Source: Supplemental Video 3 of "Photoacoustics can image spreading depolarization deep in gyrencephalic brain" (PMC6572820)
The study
The authors use combined photoacoustic and ultrasound imaging on the exposed brain of anaesthetised pigs to test whether blood signals can be used to follow spreading depolarization, a travelling wave of near-complete neuronal depolarization, below the brain surface.

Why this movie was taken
It belongs to the "cluster experiment", in which the brain had been stimulated repeatedly with KCl before recording and left until activity subsided. One sagittal plane of the left hemisphere, about 1 cm from the midline, was imaged for 51 min; a single new KCl stimulation followed a 15 min baseline. Top panel: log of estimated total haemoglobin (HbT, from spectral unmixing; arbitrary units, dark blue low, yellow high), with depth in mm. A gel pad lies between probe and brain. Brown and orange boxes are two regions of interest (probably ROIs 3 and 4, placed deeper and near larger vessels). Bottom panel: HbT in the boxes against time in min, in matching colours; the vertical blue line near 15 min presumably marks stimulation. Motion-corrected; playback 100 times real speed.

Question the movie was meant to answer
Does estimated HbT, including any fluctuations in it, differ before and after KCl stimulation, and if so where and when?

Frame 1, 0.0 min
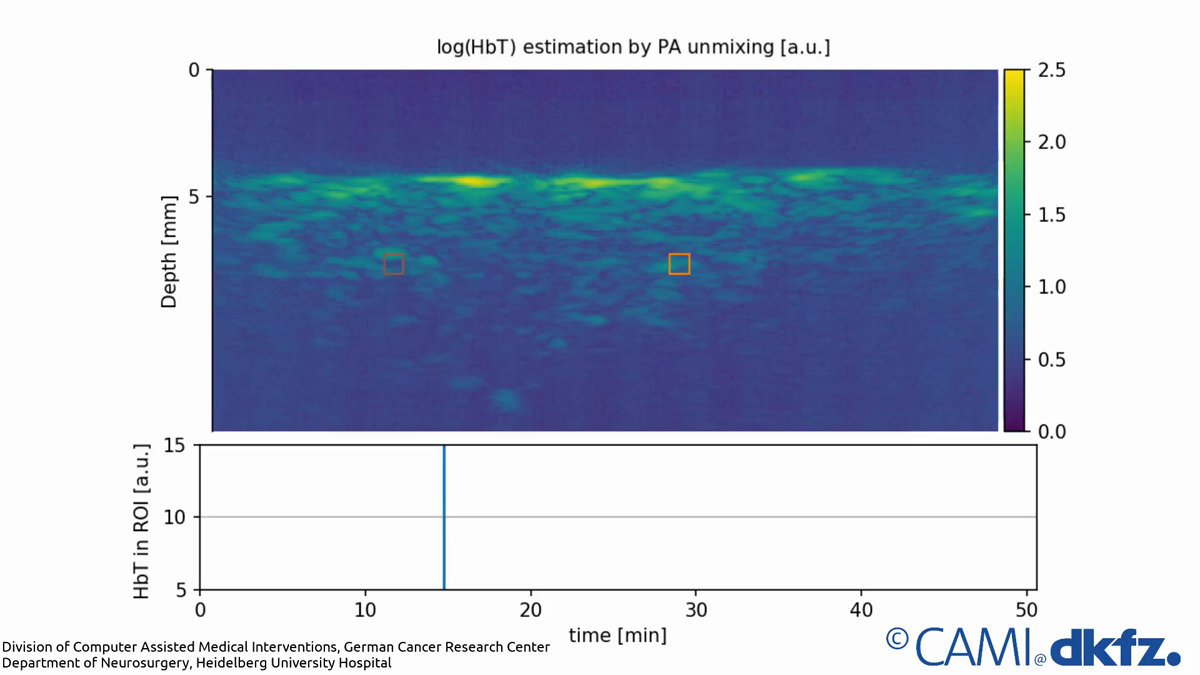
The pig cortex is resting before stimulation, its blood distributed between surface vessels and the tissue below. Under the bloodless gel pad, haemoglobin is most concentrated at about 4 to 4.5 mm depth, in bright segments that are probably pial vessels cut lengthwise. Beneath them, patchy signal probably reflects penetrating and sulcal vessels with unresolved microvessels between them. Both boxes sample tissue roughly 3.5 mm below the brain surface; the fading further down partly reflects lost light, so it cannot be read simply as less blood.

Normally, neurons and astrocytes signal to arteriolar smooth muscle, matching blood supply to demand, while Na/K-ATPase keeps extracellular potassium low. Concentrated KCl can overwhelm that gradient: neurons depolarize, release potassium and glutamate, and recruit their neighbours in a wave that, in other work, travels at a few millimetres per minute. Vessels may then dilate, constrict or do both in sequence. HbT reports the resulting blood volume, not the depolarization itself.

This brain has already been stimulated repeatedly, so its ion balance and vascular tone may not be those of a naive cortex. The ROI plot is still empty, so one frame cannot show whether blood volume is steady or fluctuating; the 15 min baseline must establish that.

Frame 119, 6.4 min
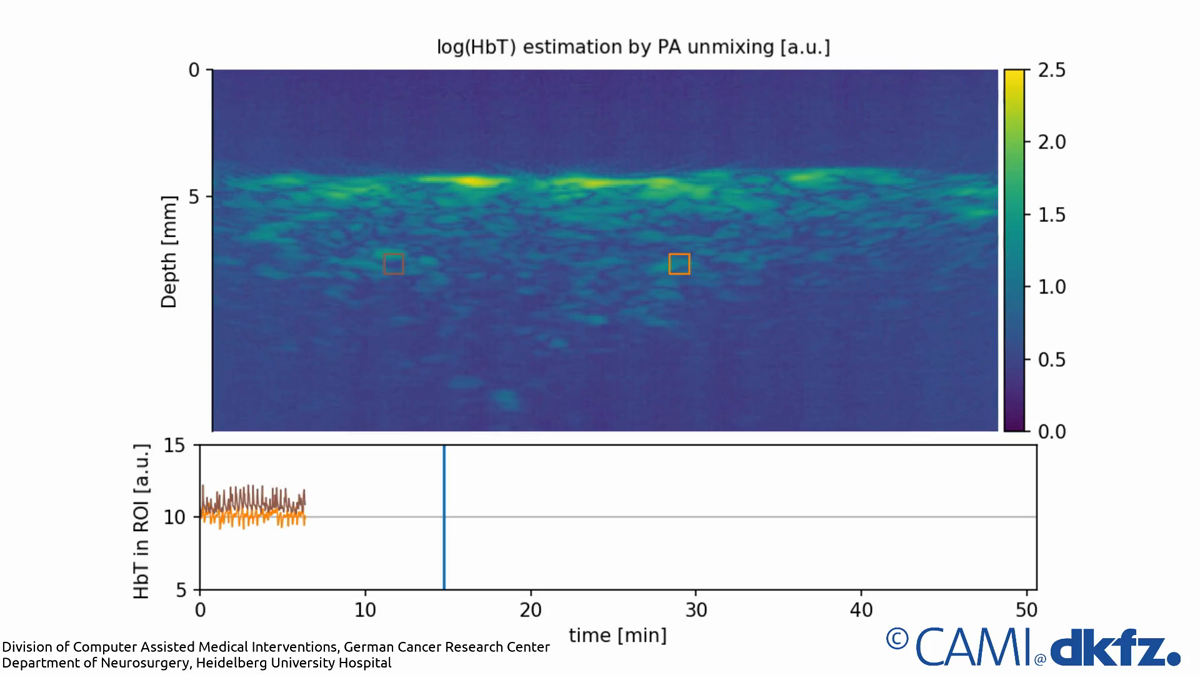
The resting cortex keeps a steady mean blood volume, but HbT in both deep regions fluctuates rhythmically around it. The brown region swings between roughly 10 and 12 and the orange one between about 9 and 10.5, with several swings per minute and no sustained drift. The vessel pattern stays in place, with no front of rising or falling HbT crossing the tissue, so nothing here looks like a spreading depolarization.

One possible source is vasomotion: arteriolar smooth muscle contracting and relaxing through cycles of calcium release and membrane potential, which in other work produces slow oscillations near 0.1 Hz. But the brown swings are mainly sharp upward peaks and the orange ones largely downward dips. That could also arise if breathing or pulsation, perhaps undersampled, shifted vessel edges in and out of small boxes despite motion correction. The amplitude of the swings, as well as the mean, is therefore the baseline to compare with the response to KCl.

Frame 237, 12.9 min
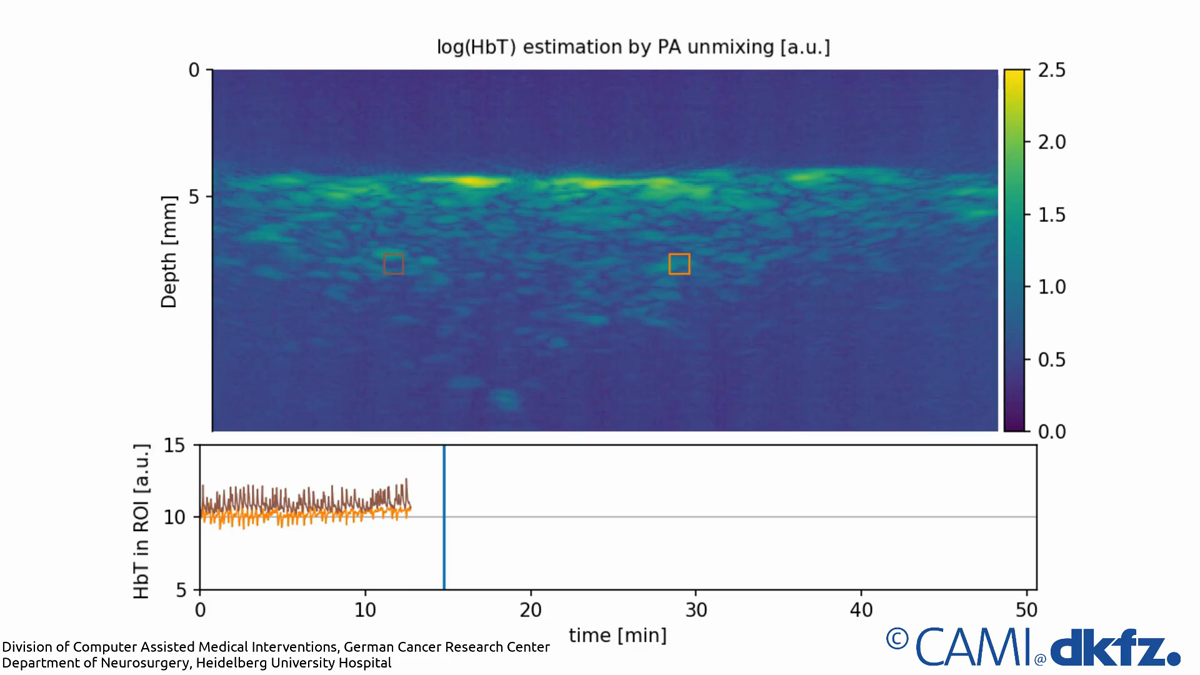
The cortex is still unstimulated, yet its resting blood signal is not perfectly stationary. From about 6 to 7 min the orange region's dips become shallower and its level creeps up from about 10.1 to about 10.5. The brown region changes later: from about 10.5 min its level lifts by about 0.3, with one peak reaching about 12.6. Total HbT in the deeper tissue rises only about 1%, the vessels keep their pattern, and no front of changing HbT crosses the tissue, so a spontaneous spreading depolarization is not evident.

Both regions, about 11 mm apart, drift the same way, so a shared influence is possible: blood pressure, arterial CO2 or anaesthetic depth could slightly alter arteriolar tone, or a change in breathing could alter how tissue motion is sampled. Their different starting times also leave room for local causes, including slow recovery from the earlier KCl stimulations. A response to the new KCl must therefore exceed this drift of a few tenths of a unit. The orange region's rapid swings have already shrunk to less than half their early size, so small swings there cannot later be credited to KCl.

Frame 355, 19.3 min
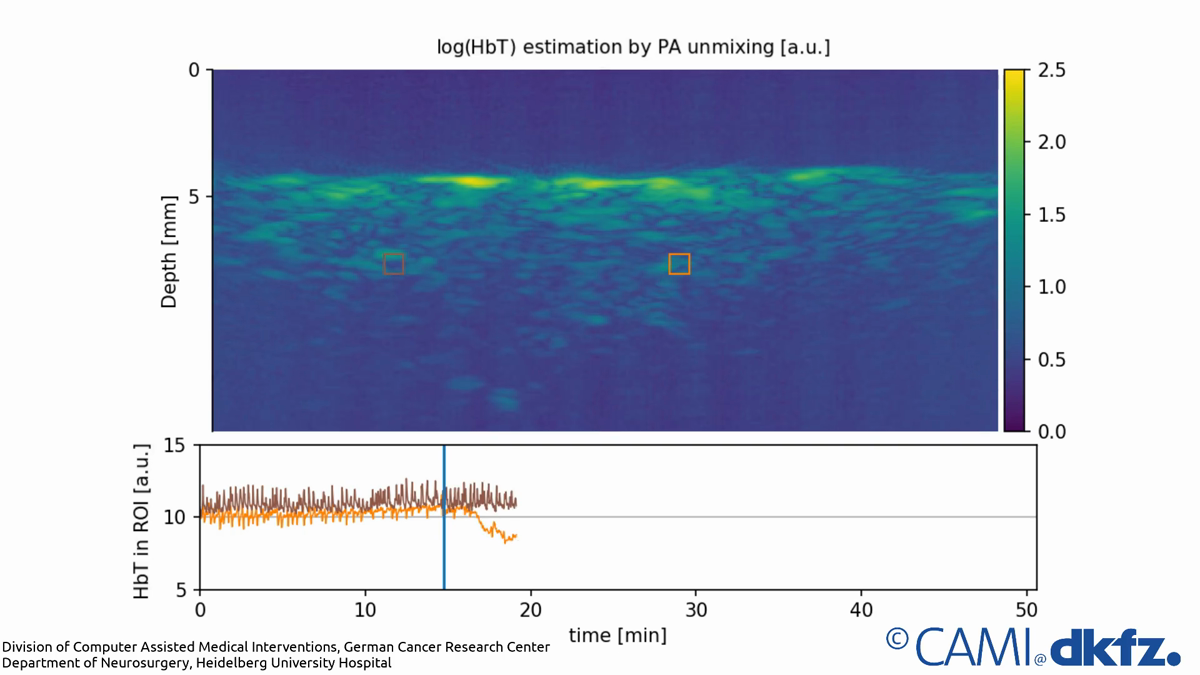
The small vessel bed in the orange region has begun losing blood volume, consistent with a vascular response to the KCl. Its HbT stays near 10.5 for about 1.5 min after stimulation, then falls in two steps to about 8.3 by 18.5 min, roughly 20% and far beyond the baseline drift. The tissue within about 2 mm loses only about 2% on average, so the loss is very local. The brown region, about 11 mm away, keeps its level and rhythm, so a fall in blood pressure or a change in arterial CO2 is an unlikely cause.

A travelling depolarization fits the delay. The vessel pattern rearranges most strongly near 17.7 min beyond the orange region, on the side away from the brown one, and about a minute later around the orange region itself. In the companion oxygenation recording of this plane, saturation in shallower tissue near the orange region drops from about 65 to 30% at 18.3 min. In rat cortex, blood volume also dips as a depolarization arrives [PMC9714680]. Raised extracellular potassium probably depolarizes arteriolar smooth muscle and constricts the vessels. Sideways slippage out of the box is unlikely, as the surrounding pattern moves less than 0.01 mm, but motion out of the plane remains possible.

The tissue between the regions is disturbed from about 14 to 15 min, probably by applying the KCl, but this is not where the later change starts. A delayed fall in the brown region would support a travelling wave.

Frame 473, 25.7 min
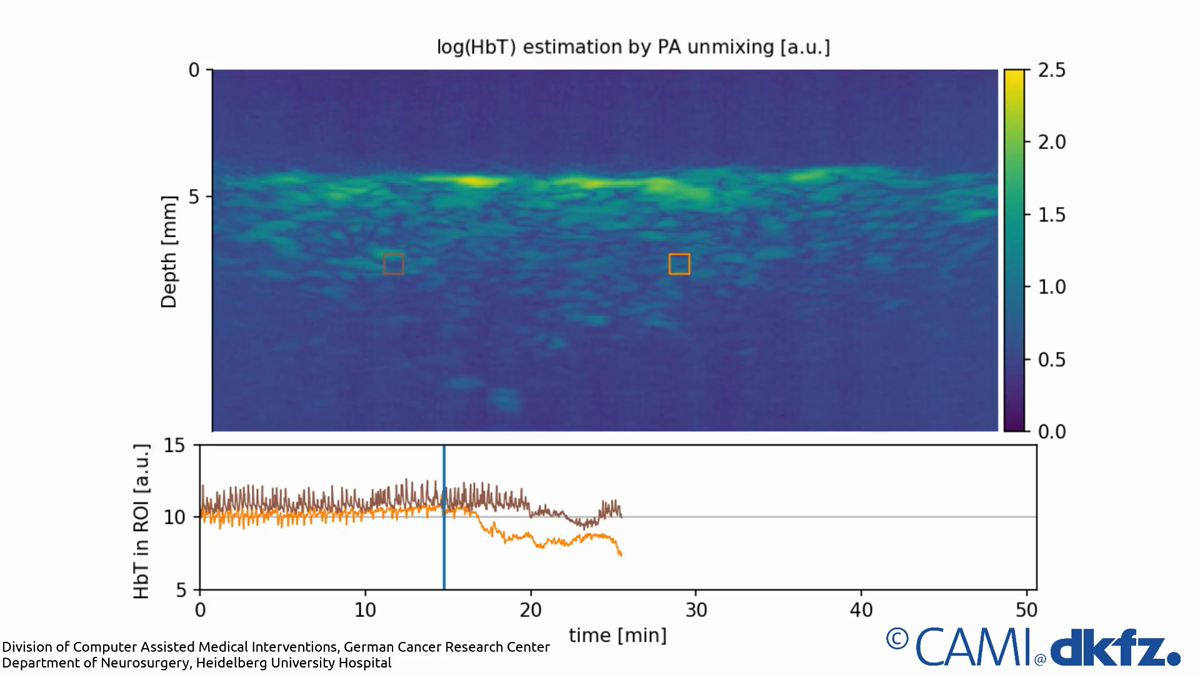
The brown region now loses blood volume too, as a travelling wave would predict. Its HbT steps down from roughly 11 to 10.3 near 20 min, just as low oxygen saturation reaches that part of the plane in the companion oxygenation recording (19.7 min), then sinks to about 9.5 by 23 min. That hypoxia passed the orange region at 18.3 min, an apparent speed near 7 mm per minute. A second one passes the two sites at 22.6 and 25.0 min, nearer 4 to 5 mm per minute. Both lie within the 2 to 9 known for spreading depolarization [PMC8884062], although a front crossing the plane obliquely would look too fast. The HbT pattern rearranges in the same order, too subtly to see by eye.

The rhythm changes as well: the brown region's sharp peaks shrink to about a third during its fall and mostly return as HbT recovers after 24 min. Constricted arterioles probably oscillate less, then relax as Na/K-ATPase clears potassium; altered tissue motion could also damp the peaks.

The orange region dips again to about 8.0 at 20 to 21 min, recovers to about 8.8 in the minute after the second hypoxia, then drops to about 7.4. Its vessels probably dilate briefly behind that wave and then lose tone control again. The brown region rises meanwhile, so a single systemic cause is less likely.

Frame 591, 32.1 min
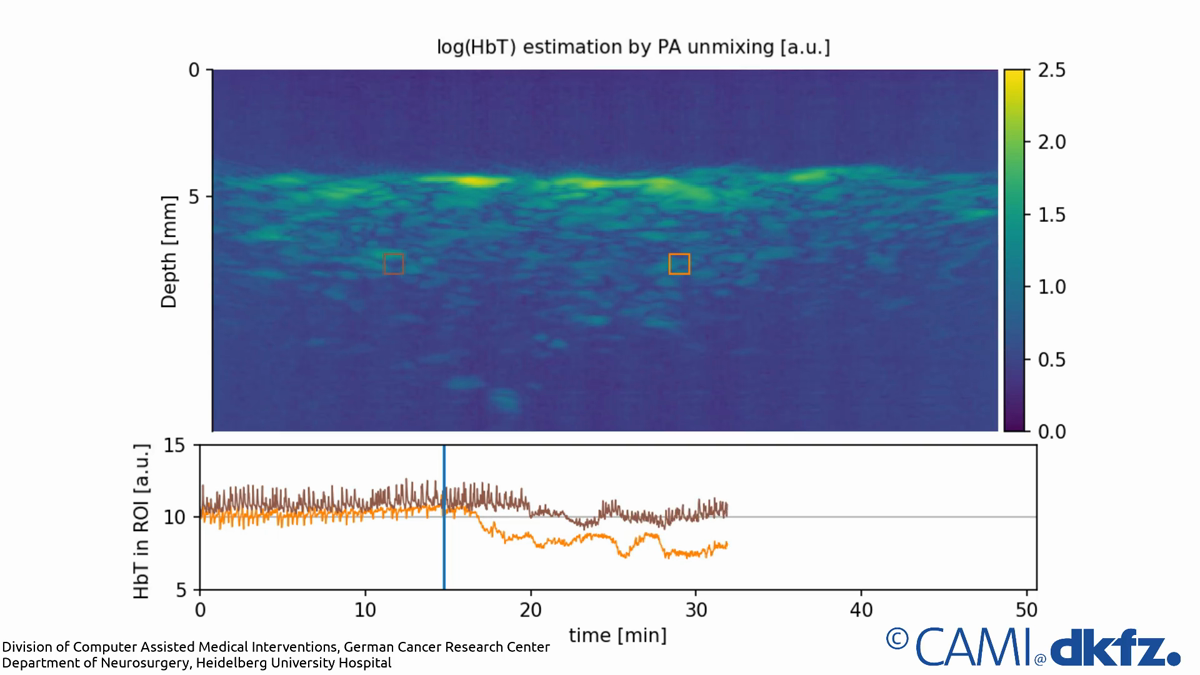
The deep tissue is now being swept repeatedly after the single KCl stimulus. In the orange region, HbT bottoms near 7.3 just before 26 min, rebounds to about 8.8 by 27 min, falls to about 7.5 by 28 min and stays there until a rise to about 8 at 31 to 32 min. Each rebound begins around a new trough of oxygen saturation in the companion oxygenation recording, at 26.0 and 30.2 min. Waves therefore appear to mark the recoveries here: vessels already low in blood probably dilate behind each one, then constrict again.

The brown region sinks to about 9.7, with swings to 9.3, near 28 min and recovers toward 10 to 11. Hypoxia reaches that part of the plane at about 28.7 min, some 2.5 min after the orange side.

Repeated, ordered hypoxia makes a cluster of depolarizations more likely than one wave with several vascular phases. Troughs pass the orange site 3.5 to 4 min apart. Residual KCl or a circling wave could sustain them; arrival from the same side each time fits either.

Brown swings shrink again at low HbT, though less than during the first fall, so their link to vascular state is loose. Orange HbT never regains baseline, suggesting lasting constriction, or swelling that compresses vessels.

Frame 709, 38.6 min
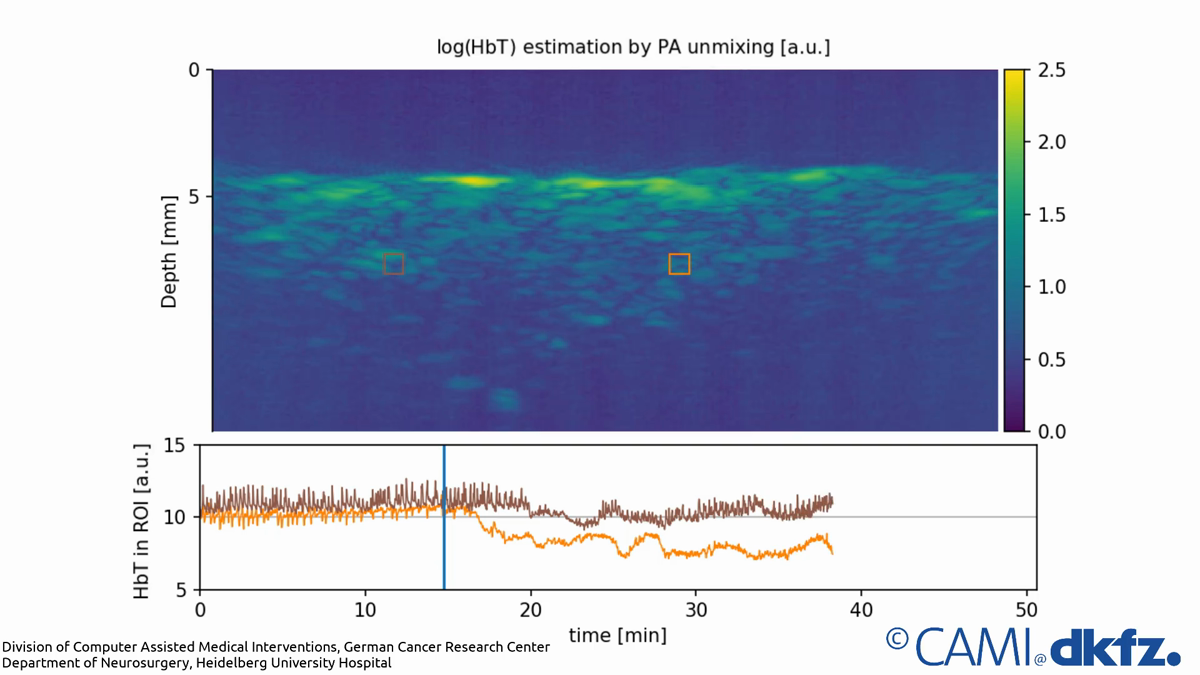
The deep tissue is still cycling between loss and recovery of blood volume more than 20 min after KCl. In the orange region, HbT slips from about 8 to 7.3 by 33 min and stays low until about 35.5, when a further hypoxic wave passes in the companion oxygenation recording. It then climbs to about 8.6 near 37.5 before dropping sharply. As before, refilling follows the wave by a minute or two and does not last.

The brown region keeps a different phase. Its HbT peaks near 33.7 and again near 38.5 min, close to the passage of hypoxia there at 33.1 and 38.3 min, and dips to about 10.1 in between. One possibility is that its vessels fill as the wave arrives and constrict behind it, while those of the orange region do the reverse. The two HbT traces then do not give the wave's travel time; hypoxia takes nearly 3 min to cross from the orange to the brown side.

Repeated waves thus explain these cycles better than one wave with several vascular phases, although voltage was not recorded. The brown dip is shallower than its first fall, so that tissue is probably restoring its ion balance better. Orange recoveries reach only 8 to 8.8, suggesting its arterioles relax to a new, lower set point.

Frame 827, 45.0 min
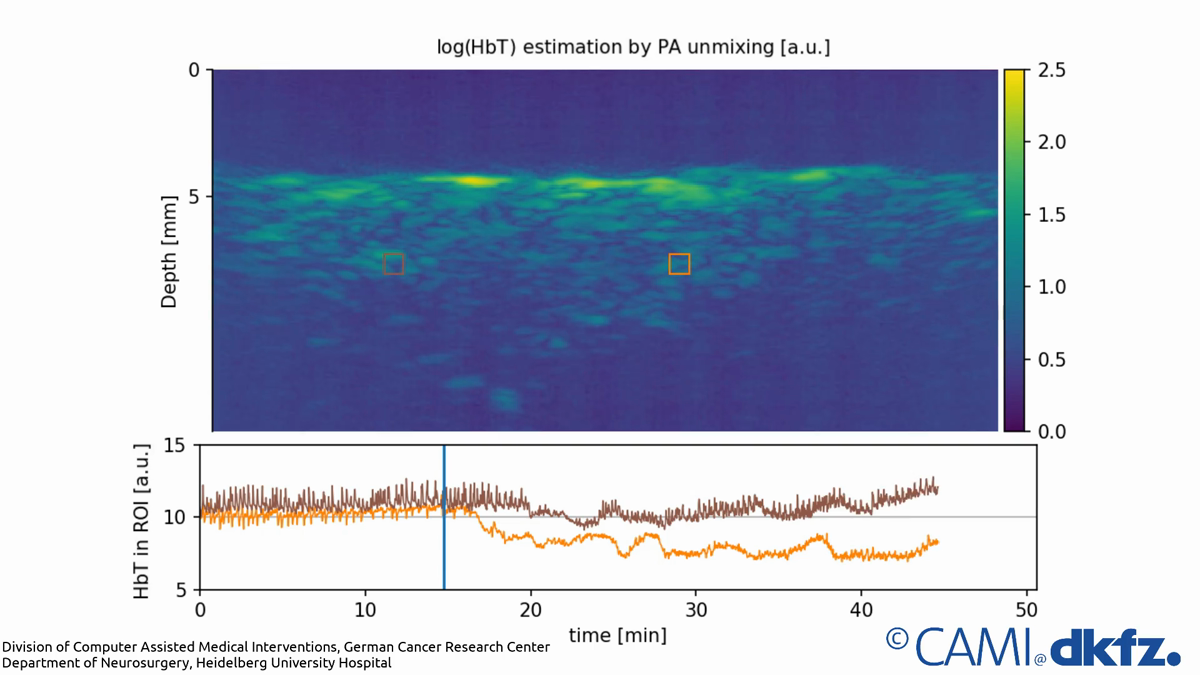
The two deep regions now diverge: the orange region stays poor in blood while the brown region fills beyond its resting level. Orange HbT ends its fall near 7.3 by about 38.5 min and remains there until about 43 min. This is the longest quiet stretch so far, and the companion oxygenation recording shows why: no hypoxic wave passes the orange region between 35.6 and about 42.7 min. The waves are becoming less frequent, perhaps because each leaves the tissue slower to be excited again.

The brown region dips to about 10.5 near 40 min. No new hypoxia reaches it then, so this is probably the ebb after the wave at 38.3 min. Its HbT then climbs to about 12, with its troughs also above their baseline level, so fuller vessels, not just taller swings, account for the rise. Its arterioles are probably dilating, perhaps driven by adenosine or other metabolic vasodilators.

Orange HbT rises to about 8.3 near 44.4 min, shortly after the next wave passes it; that wave reaches the brown side about 2 min later, at 44.6 min. Deeper tissue across the plane also gains about 2%, so higher blood pressure or arterial CO2 could contribute. The orange region's persistent deficit still suggests local constriction or swelling.

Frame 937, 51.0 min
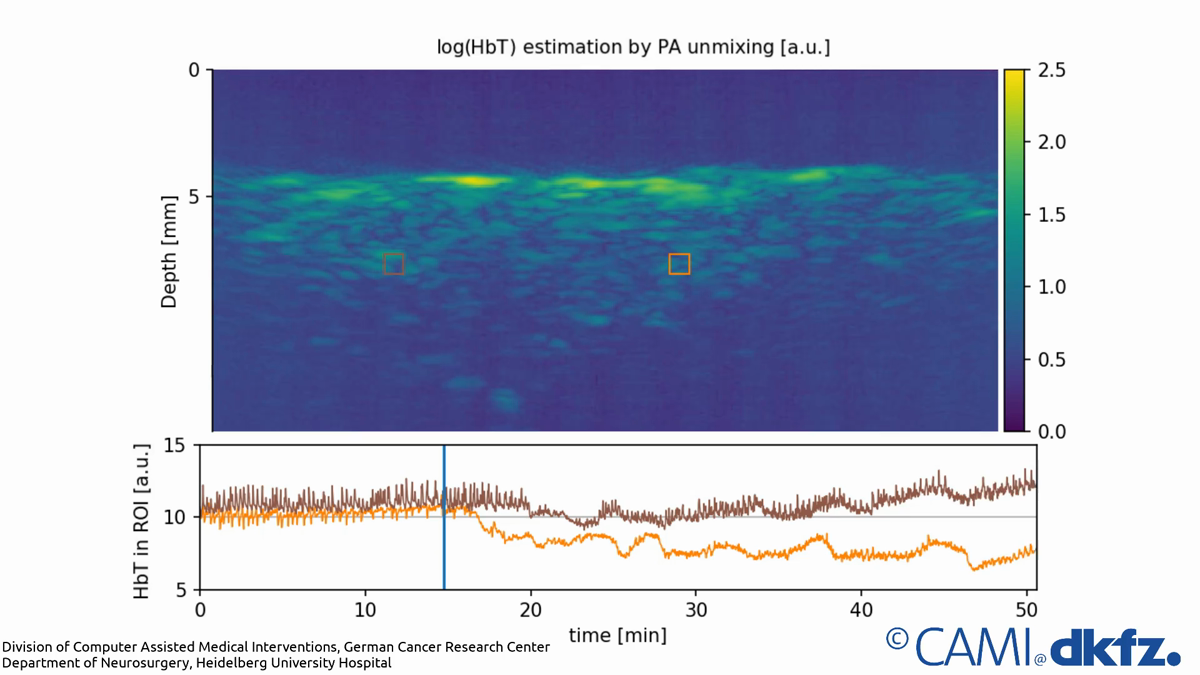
The orange region goes through one more loss of blood volume, its deepest, and neither region ends the recording in its resting state. Orange HbT drops from about 8.3 to 6.4 by about 47 min, then recovers to only about 7.7. The brown region slips from about 12 to 11.3 over nearly the same minutes, then refills to about 12.3.

The two falls start almost together, but this need not mean a wave from a new direction. In the companion oxygenation recording, the preceding wave crosses from the orange to the brown side at 42.7 to 44.6 min, and the next follows the same order at 48.7 to about 50 min. The brown region loses blood directly behind the wave and the orange region only after a brief refill, so the later arrival at the brown side brings the two falls together. A brief fall in blood pressure or arterial CO2 could add to this.

After KCl, then, slow HbT cycles replace the steady baseline, earlier and more strongly in the orange region. Its lasting deficit probably reflects local constriction, swelling, or vessels displaced out of the plane, while the brown region's excess suggests dilation. Repeated travelling hypoxia makes a cluster of depolarizations the best explanation, but without voltage recordings it remains an inference.

